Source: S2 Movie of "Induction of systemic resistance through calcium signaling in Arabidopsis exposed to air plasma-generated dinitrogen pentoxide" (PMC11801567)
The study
The authors use an air plasma device to make reactive gases (mainly N2O5, NO/NO2 or O3), blow them onto Arabidopsis thaliana plants, and examine early physiological responses, including cytosolic calcium and expression of defense-related genes.

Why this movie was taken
It is the N2O5 case in a set of whole-body exposures that also includes dry air, NOx and O3. A single three-week-old Col-0 plant carrying p35S-GCaMP3 (calcium sensor, green, brighter when cytosolic calcium rises) is imaged with a fluorescence stereo microscope. The gas, which also contains low levels of NO2 and O3, comes from a tube placed 10 mm from the plant. One panel. The printed clock (apparently min:s) runs from -00:10 to 04:51; zero is presumably the start of exposure, but this is not stated for the movie. Images were acquired every 0.52 s according to the methods; some frames in the file appear to be repeated. The exposure time for this movie is not clearly given. No scale bar is visible in the frames shown.

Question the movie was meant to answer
Does cytosolic calcium change in a plant whose whole body is exposed to N2O5 gas, and if so, where and when?

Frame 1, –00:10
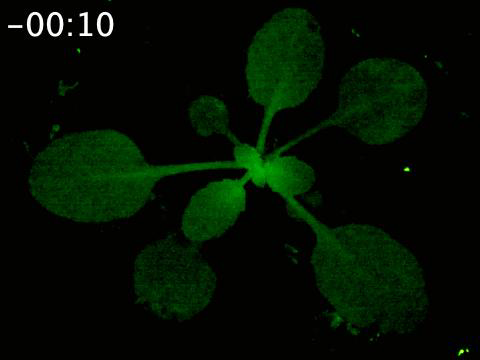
The rosette is at rest, ten seconds before the clock's zero, and its cells appear to be holding cytosolic calcium low. In plant cells generally, pumps and exchangers keep free calcium near 100 nM in the cytosol, far below the wall and vacuole, so opening channels can produce a rise within seconds. GCaMP3 reports such a rise because calcium-bound calmodulin in the sensor grips its partner peptide and brightens the attached GFP.

Broad older blades surround small, young leaves crowded over the shoot apex; the small round blade on a thin stalk is probably a cotyledon. Petioles carry the vascular strands that link each blade to the centre. All these organs glow dimly, with no bright patch or front in any blade, as expected of an unstimulated plant. The young leaves, petioles and some midribs shine more than mature blades, but this single-wavelength sensor cannot separate calcium from sensor amount. Small, cytoplasm-rich cells, stronger 35S expression and overlapping tissue probably explain much of the difference.

The experiment asks whether N2O5 breaks this rest. The gas could enter through stomata or react at the wet leaf surface, where it hydrolyses to nitric acid; acid, oxidation or nitration might then open calcium channels.

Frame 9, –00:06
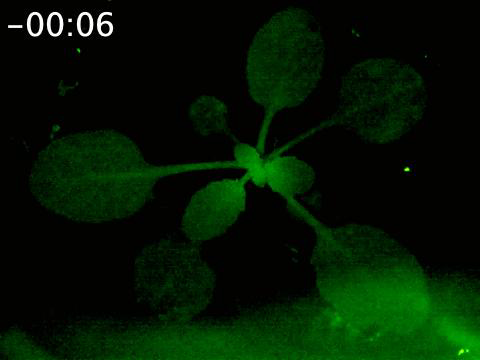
The plant still appears to be at rest: no blade, petiole or young leaf produces a local calcium rise that spreads through its tissue. The sudden glow over the distal half of one mature leaf is probably not a GCaMP3 response, because it continues past the leaf margin into empty background where there are no cells to carry the sensor. A blurred object, probably the gas tube or a hand positioning it, would explain this. It hides that leaf's tip, so calcium there cannot be judged.

The mature blades dim slightly over these four seconds, while the young central leaves keep most of their signal. Falling calcium after the excitation light came on is possible, but faint non-living specks around the rosette fade too, so bleaching or weaker illumination is likelier. The visible petioles and the leaf bases nearest the glow stay dim, so nothing suggests that the setup has touched or wounded the plant.

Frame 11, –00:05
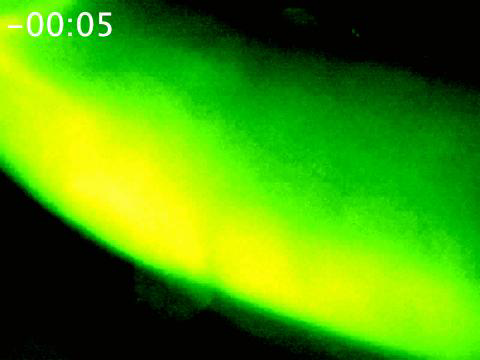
The plant shows no calcium response that can be identified here, because something now passes between most of the rosette and the lens. The intense glow is almost certainly not GCaMP3: it appears within about a second, spans leaves and empty background alike, and ends in a smooth edge that follows no blade, vein or petiole. This supports the earlier reading of a hand or tube being moved into place, its surface probably fluorescing or scattering the excitation light.

Where tissue stays in view it looks at rest. The two blades on the far side of the rosette remained dim and in place as the object swept in, and the uncovered part of one older round leaf is still dim now. Touch or bending can raise cytosolic calcium within seconds in Arabidopsis, so accidental contact would matter. No leaf has visibly shifted, but the covered leaves and shoot apex cannot be judged until they reappear.

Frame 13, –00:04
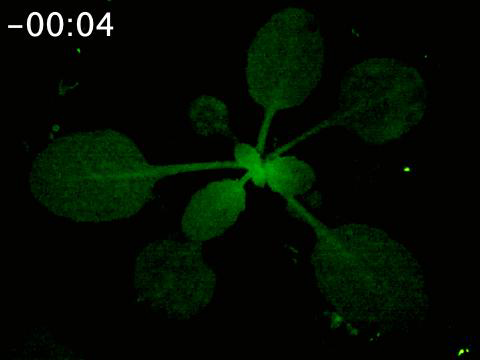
The plant comes out of the obstruction still at rest, so the covered leaves and shoot apex can now be judged. No blade carries a calcium patch or advancing front, and the earlier pattern is back, with young central leaves and petioles brighter than the dim mature blades.

As the object cleared, one mature leaf and several petioles briefly looked much brighter, but the same haze lay over the cell-free background, and all of it was gone within about a second. Calcium rises in Arabidopsis leaves usually take many seconds to be pumped back down, and GCaMP3 must also release its calcium, so loss this fast fits a passing object, not a cellular response.

The leaves lie essentially where they did before, and no rise marks a touched or bent site. Harmful contact is therefore unlikely, although a weak or delayed touch response could still appear. This gives a usable pre-exposure baseline, if zero marks gas onset.

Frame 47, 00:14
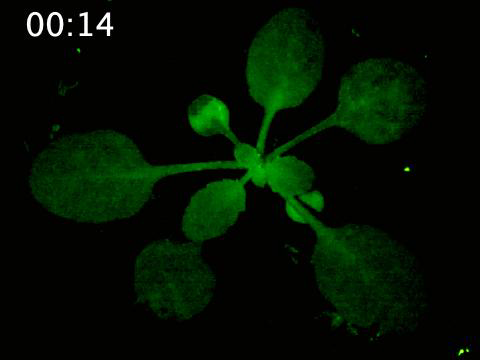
The plant now mounts its first convincing calcium response, six to eight seconds after the clock's zero, and the oldest small organs lead. The probable cotyledon brightens at one spot on its margin, and within about six seconds the signal fills most of the blade except a distal sector, while its stalk begins to brighten from the blade end. A small blade partly hidden beneath a mature leaf's petiole rises almost together with it; its position across the rosette suggests the second cotyledon.

Mature leaves follow one to several seconds later and more weakly, first at the base of the upright leaf and in scattered patches of one older round blade, while the young central leaves barely change. Background specks stay steady, so cells rather than illumination changed. Acid usually dims GFP-based sensors, so cytosolic acidification alone would not explain the gain.

If gas flow began at zero, N2O5 products probably opened calcium channels. Spread could reflect cell-to-cell relay or uneven gas arrival. Air movement alone is a weak explanation, because the companion plant in dry air shows no comparable rise.

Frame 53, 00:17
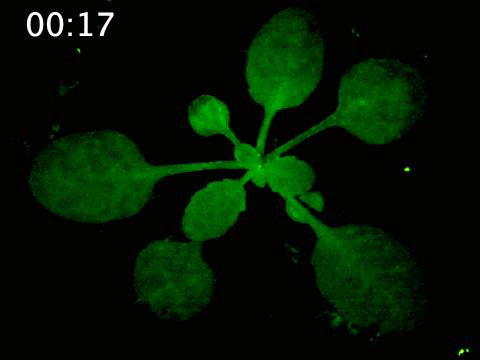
The calcium response now becomes plant-wide: mature and young blades rise together within about three seconds, while the cotyledons that led begin to change course. The half-hidden cotyledon fades. In the exposed one the first bright margin dims, but the distal sector partly fills and the signal advances through the stalk toward the shoot, taking about six seconds to cover its length. Cells that responded first are probably already pumping calcium back out of the cytosol as their neighbours respond, so this looks like a travelling transient, not sustained leakage from dying cells.

In the largest leaf the lamina rises in mottled patches until the midrib barely stands out, and the older round leaf brightens from scattered interior spots. The expanding young leaf beside them rises almost evenly, whereas the far margin of another round blade lags. Several blades start before their own petioles, and no front leaves the shoot centre, which favours gas acting on each leaf locally over a single vein-borne signal. The mottling may reflect patchy stomatal entry or differing cell sensitivity. Background specks remain steady, so stronger illumination is unlikely.

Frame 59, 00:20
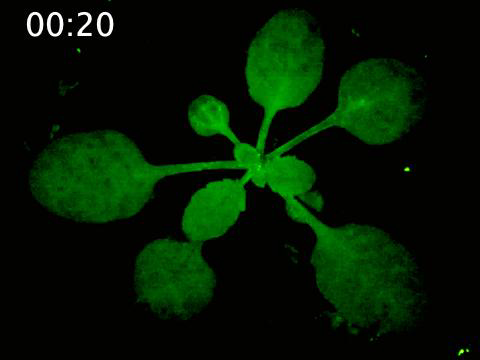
The mature blades keep gaining cytosolic calcium while the half-hidden cotyledon falls steeply and the exposed one redistributes its signal, so the organs are running through similar transients on different schedules. In the largest leaf the mottled patches merge as the whole lamina brightens steadily, leaving small dim islands. The older round leaf also fills from its interior spots, and the opposite large blade rises out toward its ragged distal edge. Calcium entry, or release from internal stores, probably still outpaces removal in these cells. The dim islands could be cells that respond late or weakly, or ones that hold less sensor.

In the exposed cotyledon, the interveinal lamina that lit first dims, while streaks along its veins hold and the tissue beside the stalk, and the stalk itself, still gain. The blade as a whole is therefore not yet recovering; early cells remove calcium as later ones take it up. The half-hidden cotyledon fades across its visible area, strengthening the case for active calcium removal.

The other round blade brightens near its midrib, but its far margin still lags, consistent with uneven gas delivery or sensitivity. No front crosses from one leaf to another, so local triggering remains the simpler reading.

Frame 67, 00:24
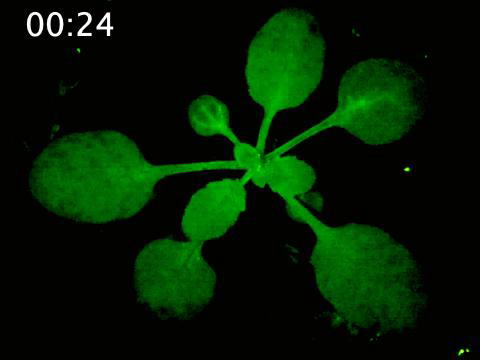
The mature blades approach a more uniform calcium elevation, while the cotyledons continue to recover. In the largest leaf, most dim islands fill in over about four seconds, so many of those cells were probably late responders rather than cells lacking sensor. The older round leaf and the opposite large blade also gain signal, the latter more evenly out toward its ragged edge.

In the exposed cotyledon, the lamina fades and leaves a branching pattern that matches its veins, which supports the earlier idea that vein-associated cells recover more slowly. These narrow, cytoplasm-rich cells may hold calcium longer, though denser sensor along the veins could look similar. The half-hidden cotyledon dims further without such a clear pattern.

The other round blade now shows signal along its midrib and a side branch, while its far margin stays weak. Vascular cells may therefore respond strongly there, but no moving front along the petiole shows the vein carrying a signal between leaves.

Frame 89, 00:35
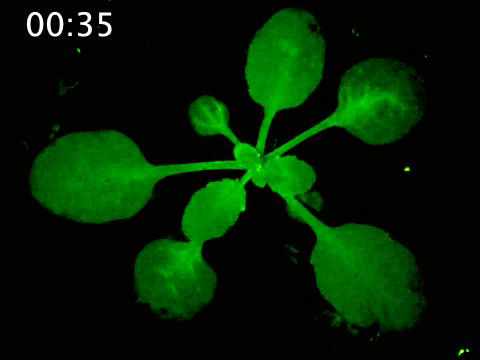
The plant now shifts from a diffuse lamina response toward a vein-centred one, most clearly in the two older round blades. They sit roughly opposite each other and are probably the first true leaf pair, so their shared pattern may reflect age. In both, the petiole, the tissue at the blade base and the midrib region with its branches brighten over about ten seconds, while parts of the lamina farther out stay dim. These regions gain signal, so slow recovery alone cannot explain the pattern: they raise calcium later than the first-responding mesophyll and epidermis.

In one of these blades, two central veins light up separately from the bright base, which argues against a single wave entering through the petiole. In wounded Arabidopsis, the channels GLR3.3 and GLR3.6 are needed for calcium signals to travel along the vasculature (PMC12411437); whether they act here is unknown.

The largest leaf and the opposite large blade level off at a broad elevation, and the upright leaf gains two bright spots in its distal interior. A second rise is also starting: the outer edge of one of the smallest leaves brightens, and the exposed cotyledon's dimmed lamina begins to refill, so its vein pattern loses contrast without the veins dimming. The half-hidden cotyledon stops falling and turns up slightly.

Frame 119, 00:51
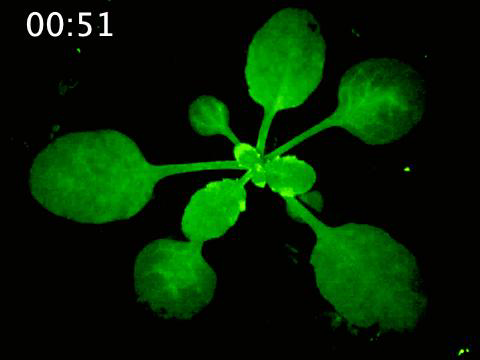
The young central leaves now carry a second calcium rise that starts at their edges, on top of a first response that had already roughly doubled or tripled their resting signal. The outer edge of one of the smallest leaves and a tooth near the base of the expanding leaf strengthen, and over about fifteen seconds both margins of the leaf across the shoot centre and the distal end of the expanding leaf follow, while blade centres rise less. Background specks remain steady, so calcium influx or release probably exceeds removal locally. Thin margins or tooth-tip pores (hydathodes) could admit more N2O5 products, but a delayed signal from older leaves remains possible.

Both cotyledons rise again too. The half-hidden one, which had lost about three fifths of its first gain, recovers much of it. In the exposed one the lamina refills until the vein pattern nearly disappears, so the veins lose contrast without losing calcium.

The largest leaf, which had become smooth, develops broad bright patches, mainly in its basal half, and the base of the upright oval leaf brightens beside its midrib. The response is therefore not one simple transient per organ. The older round blades keep their vein-centred pattern, and the bright area spreads farther out from the blade base.

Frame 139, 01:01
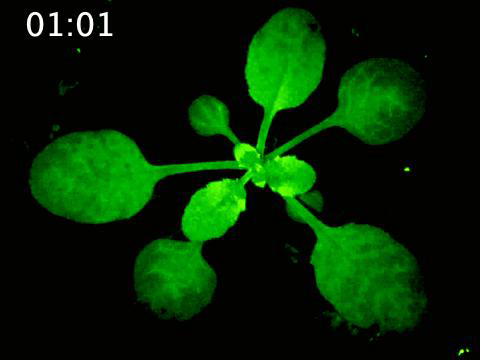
The young leaves now carry their second calcium rise inward from the margins. In the expanding leaf, the patches on its basal edges enlarge over about ten seconds and reach into the proximal lamina, the middle of the blade gains about as much, and the distal end, which rose earlier, approaches its maximum. The midline next to the petiole is still dim. The young leaf across the shoot centre also gains from its edges toward mid-blade. This gradual advance suggests relay between neighbouring cells, or products seeping inward, more than gas reaching all cells at once. Arrival through the petiole fits poorly for these leaves, because tissue beside the petiole lags.

Mature blades show a different order. In the largest and the upright leaf, the second rise began in the basal lamina and now extends into the middle, while the tips still wait. That order could reflect a signal arriving from the petiole or more responsive basal tissue; against simple vein delivery, the largest leaf's midrib lags the lamina beside it. The opposite large blade loses its evenness and develops brighter streaks, some probably along side veins, so it too enters a second phase.

Meanwhile the two older round blades lose contrast in their central veins, one mainly by dimming, so their vascular response is probably recovering as other tissue rises.

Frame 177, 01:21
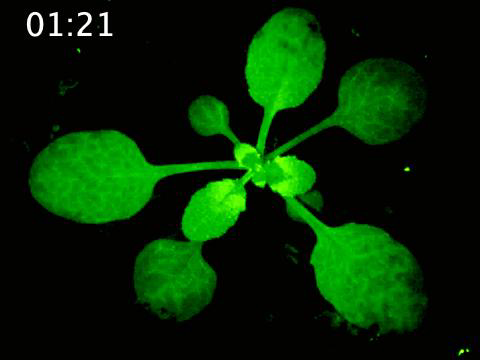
The second calcium phase now reaches the distal parts of the mature blades, more slowly than their first rise. In the upright leaf the basal signal passes its peak while the distal half rises, so the base no longer stands apart. In the largest leaf the tip and midrib join the rest, so this phase needs roughly twenty to thirty seconds to cross these blades from base to tip. The opposite blade gains signal throughout, most in its basal and central lamina, while its distal part stays streaked. Renewed entry or release probably exceeds removal in these cells.

Two interior spots in the distal upright leaf, among its brightest tissue at 00:35, do not join and now look darker than their surroundings. Cells that responded strongly early may be less able to respond again.

In the expanding leaf the distal end is already declining while the basal patches merge and brighten, the tissue nearest the petiole last. In the young leaf across the shoot centre, signal from the two edges meets mid-blade; the dim area at its base has a sharp, rounded border and may be a smaller overlying leaf. Inward relay or seepage therefore still fits the young leaves best.

One older round blade dims, the other roughly holds, and both cotyledons pass their second maximum. A faint flicker of the whole view near the end is too brief to explain these opposite trends.

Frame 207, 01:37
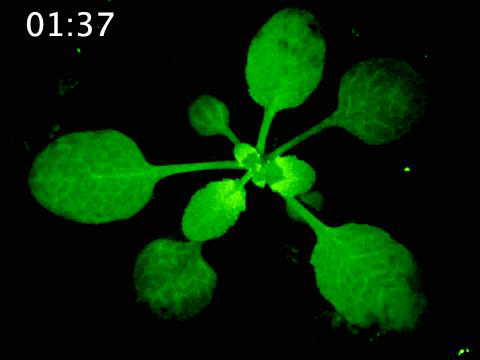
The plant's second calcium phase now passes its peak in most mature tissue, and as the laminas recover the veins stand out again. Over about sixteen seconds the largest leaf dims gradually while its midrib sharpens and a fine vein net remains. The opposite blade, the last to rise, only begins to lose lamina signal and its distal part holds nearly steady. The upright leaf fades slightly, and its two early-responding spots darken further against their surroundings. Mesophyll and epidermis are probably clearing calcium faster than vein-associated cells, although denser sensor along veins could look similar. Part of the first second's drop is the end of a brief flicker that also lifted background debris; the rest is too gradual and too different between organs to share that origin.

The older round blades sink to thin vein networks, with the lamina near their margins fading most, and both cotyledons decline slowly.

The young leaves still hold the strongest signal. In the expanding leaf the distal half falls clearly, while the basal patch has stopped advancing and softens only slightly, so the tissue that rose first also recovers first.

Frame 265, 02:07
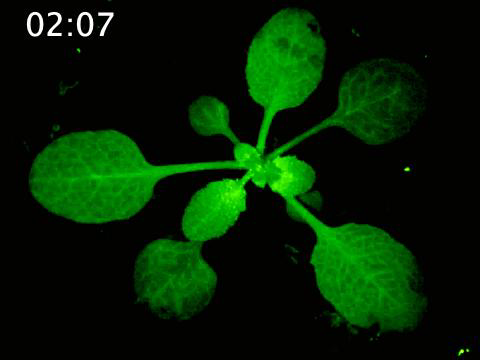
The plant keeps clearing calcium from its second phase, and the laminas recover slowly over these thirty seconds, whereas the half-hidden cotyledon first did so within about fifteen. In the largest leaf, the tissue inside the vein meshes dims steadily while midrib and net persist, so each small vein-bounded compartment now stands out. The opposite blade does the same, and its side veins resolve into a branching tree. The contrast grows gradually, so slower recovery or denser sensor along veins explains it better than a change of focus.

The upright leaf recovers unevenly: a few rounded distal patches darken below their surroundings. Two of them are the spots that were brightest early on and then failed to join the second rise, so these cells carried working sensor and probably began removing calcium sooner, without a second entry.

The young leaves also pass their peak. The expanding leaf's basal patch shrinks to a speckled zone, as if small groups of cells recover separately, and its neighbour across the centre keeps its strongest signal near the base. The exposed cotyledon keeps declining slowly, with no new rise, but stays well above its resting level.

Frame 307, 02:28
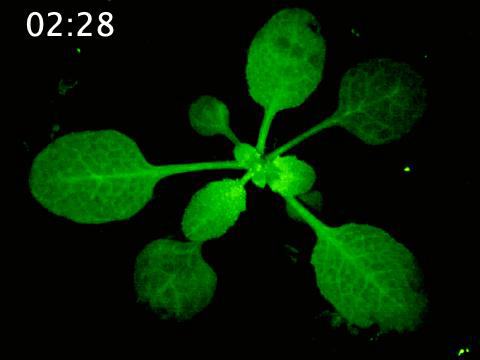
The plant continues its slow recovery from the second calcium phase, and no organ starts a new rise. The clearest change is in the youngest responding tissue. The expanding leaf's basal patch shrinks further to a few speckles, while its neighbour across the shoot centre loses its most intense basal signal. Because each patch loses contrast with the rest of its own blade, local calcium removal explains this better than uniform bleaching.

The large mature blades lose a little lamina signal, which leaves the midrib and side veins clearer until about 02:26. The lower older round blade fades more strongly, and the exposed cotyledon declines slightly.

The upright leaf's dark rounded patches neither spread nor fill in; they dim in step with their surroundings and remain above their resting level. That fits cells that recovered early better than lasting sensor loss.

In the last two seconds every organ brightens at once and its veins blur, and background debris brightens too. A simultaneous change in living and non-living objects is an optical disturbance, not a third calcium rise.

If gas is still flowing, the absence of a third rise suggests that channels have desensitised or pumps now match entry. If exposure has ended, the trigger may simply be gone.

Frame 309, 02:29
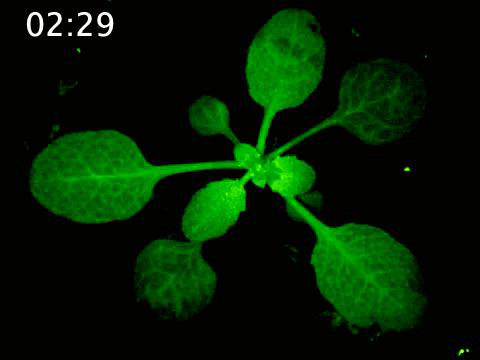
The plant's calcium is probably unchanged across this step, because cells are unlikely to alter it this abruptly in every organ at once. Within about a second, the interveinal lamina looks darker and the vein nets crisper in the largest leaf, the opposite blade and both older round blades, with no origin or direction of spread. About a second earlier the whole view, including non-living debris, had brightened and lost vein detail, so this is the end of that optical disturbance. Stray light or something moving near the plant could cause it.

Levels return close to, or a little below, those of a few seconds before, so slow recovery simply continues underneath. The clear picture still fits a lamina that has recovered further than its vein-associated cells, but this step cannot be used to time that recovery. The young leaves keep their basal speckles, the upright leaf keeps its dark patches, and no organ starts a new rise.

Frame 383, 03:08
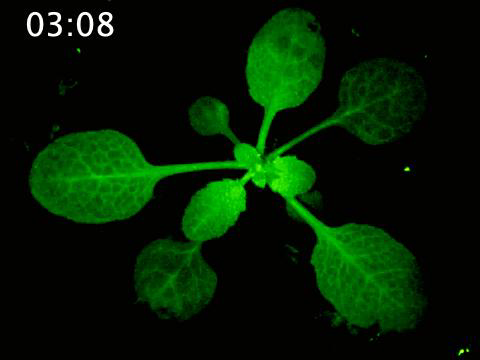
The plant continues its slow recovery from the second calcium phase, now unevenly at the scale of single vein-bounded compartments. In the opposite large blade and the lower of the two older round blades, the tissue inside the meshes darkens gradually over about forty seconds while the veins change much less; in the largest leaf the meshes fade only slightly and the signal is close to a plateau. Background specks hold steady and no single step accounts for this, so continued calcium removal from mesophyll and epidermis is convincing here.

The upright leaf now shows faint veins, and further dim patches appear below the original dark ones, several bounded by those veins. That favours compartments clearing calcium at different times over fixed local damage, although reduced sensor signal in injured cells remains possible.

In the lower older round blade the midrib becomes clearer toward the petiole as the surrounding lamina fades. No front moves along it, so this is probably lamina recovery rather than a new vein signal. The exposed cotyledon also declines. The young leaves lose more basal speckles but stay brightest, consistent with late recovery plus denser sensor.

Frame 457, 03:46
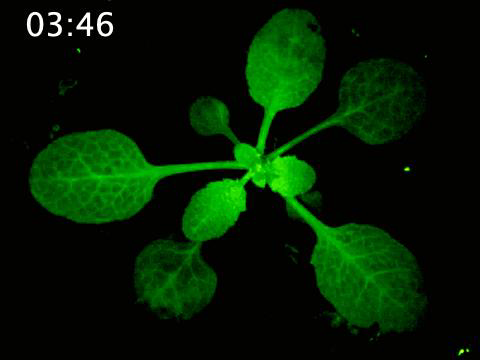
The plant stays in late recovery, with no new plant-wide calcium rise, and its organs are settling toward steadier patterns. In the upright leaf, the dark compartments gradually lose contrast over about forty seconds as the distal lamina becomes more even. The cells around them have probably now cleared calcium too, although a small refill inside the patches is also possible. Either way, lasting local damage or sensor loss becomes a less likely explanation for most of these patches. The leaf's base stays brighter than its distal half.

The largest leaf and the opposite blade keep a dim lamina between clear veins, consistent with slower vascular recovery or denser sensor there. The young leaf across the shoot centre holds a bright basal half and may even regain a little signal, but its straight inner border looks like video compression, so I would not call this a third rise. The older round blades and exposed cotyledon remain low.

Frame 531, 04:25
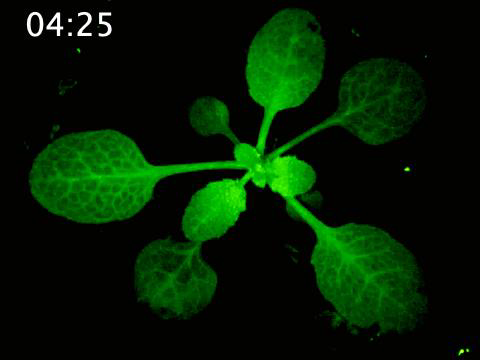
The plant has nearly settled into a late plateau, with no new calcium rise or front over these forty seconds. The upright leaf divides along its length: its dark distal compartments blend slightly further into the slowly dimming distal lamina, its base gains a little signal, and a faint vein net shows through. This fits mesophyll and epidermis reaching similar calcium levels, and further weakens the idea of lasting local damage. The net emerges gradually and then persists.

The largest leaf, the opposite blade and both older round blades keep clear veins in dim laminas. Such complete nets were not evident before exposure, so vascular cells may still hold some extra calcium, although sensor density and image quality could also explain them. Short dips and jumps shared by the whole plant are imaging effects.

The two larger young leaves stay brightest in their basal halves and creep upward by a few per cent. Their cells may be balancing residual calcium entry against removal, but leaves of the dry-air plant also brighten slowly late in their movie, so this drift need not be a response to the gas. The exposed cotyledon declines slightly.

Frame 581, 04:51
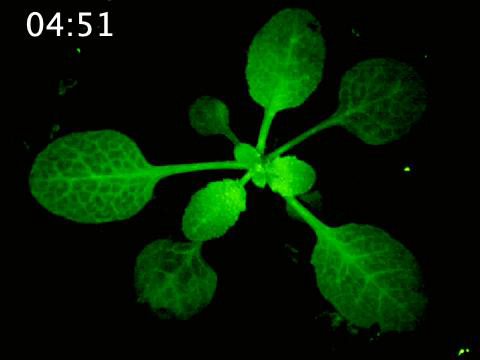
The plant ends the movie in its late plateau, with no third calcium wave and no front in any organ over the last 26 seconds. Tissues drift in different directions: the base of the upright leaf and the young leaves brighten very slightly, while the ragged distal end of the opposite blade keeps fading. Uniform bleaching would not do both. Residual calcium entry could sustain the rise, but the dry-air plant's leaves also brighten slowly, so it cannot be credited to N2O5. The upright leaf's faint vein net persists.

Across the movie, the whole plant responded: cotyledons first, within seconds of the clock's zero, then mature and young laminas, then veins in the older round blades. A second phase followed, running inward from young leaf margins and from base to tip in the largest and upright leaves. Signal in the organs still stands about two to four times above its level before zero, so recovery is incomplete, although leaves stay in place without visible collapse. The dry-air companion shows no comparable rise, so airflow alone is unlikely. The NOx and O3 companions respond strongly, so the low NO2 and O3 in this gas could contribute.

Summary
Plant cells keep cytosolic calcium low, so opening channels in the plasma membrane or internal stores can raise it within seconds, and pumps then restore it; GCaMP3 reports the balance. Before zero the rosette was at rest (–00:10), and a passing object that briefly hid it left no visible response. From 00:06–00:08 the exposed cotyledon brightened from one marginal spot, and its probable partner rose almost together with it. By 00:17 mature and young blades were rising within seconds of each other, while the half-hidden cotyledon began to recover and the exposed one passed its signal down its stalk. Around 00:35 the two older round blades shifted to a signal centred on veins and blade base. A second phase began at about 00:35: young leaves brightened from their margins inward (00:51, 01:01), both cotyledons rose again, and the largest and upright leaves rose from base to tip, with large blades peaking near 01:21. Recovery then took minutes, with laminas dimming between persistent vein nets (02:28). By 04:51 the plant had reached a plateau still about two to four times above rest, without visible collapse. N2O5 products probably triggered channel opening, but the movie shows neither channels nor gas.

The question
Yes, cytosolic calcium very probably rises throughout the shoot. Comparing –00:10 with 00:17 shows the early rise in cotyledons and mature blades; 01:01 shows the second phase, strongest at young leaf margins and bases; 02:28 and 04:51 show incomplete recovery. Background specks stay fairly steady while organs rise at different times, so illumination changes cannot explain the pattern, apart from brief whole-view flickers such as that at 02:28. The movie answers whether, where and when clearly for this one plant, except that times are relative to a zero only presumed to be gas onset. Whether N2O5 is the cause needs the companions: the dry-air plant shows only slow drift, so airflow alone is unlikely, but the NOx and O3 plants respond strongly, so traces of NO2 and O3 here are not excluded. Sensor density also prevents comparing absolute calcium between organs.

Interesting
1. Cotyledons responded first, and the half-hidden one lost about three fifths of its gain within fifteen seconds before rising again. Spots in the upright leaf that were brightest at 00:35 did not join the second phase and later looked dark. Early responders may become refractory, or gas delivery may be uneven. The order is clear, the cause uncertain. Rotating plants beneath the tube and giving repeated pulses would test it.

2. The second phase ran in opposite directions: margins inward in young leaves, but base to tip over about twenty to thirty seconds in the largest and upright leaves. In the companion movie where one leaf is gassed, unexposed leaves also brighten at their bases before their tips, so a signal from other leaves may drive the mature blades. Here the largest leaf's midrib lagged its lamina, unlike wound signals, which travel through veins before spreading into the lamina (PMC12411437). I am fairly confident of the directions, not of the routes. Sealing margins, severing petioles, or using *glr3.3 glr3.6* mutants could separate these.

3. Veins in the older round blades gained signal after the first lamina rise, and vein nets outlasted lamina recovery elsewhere. Vascular cells may respond later or clear calcium slowly. The late gain is moderately convincing; persistence is less so, given sensor density. Tissue-specific ratiometric sensors, with uncompressed recordings, would test it.

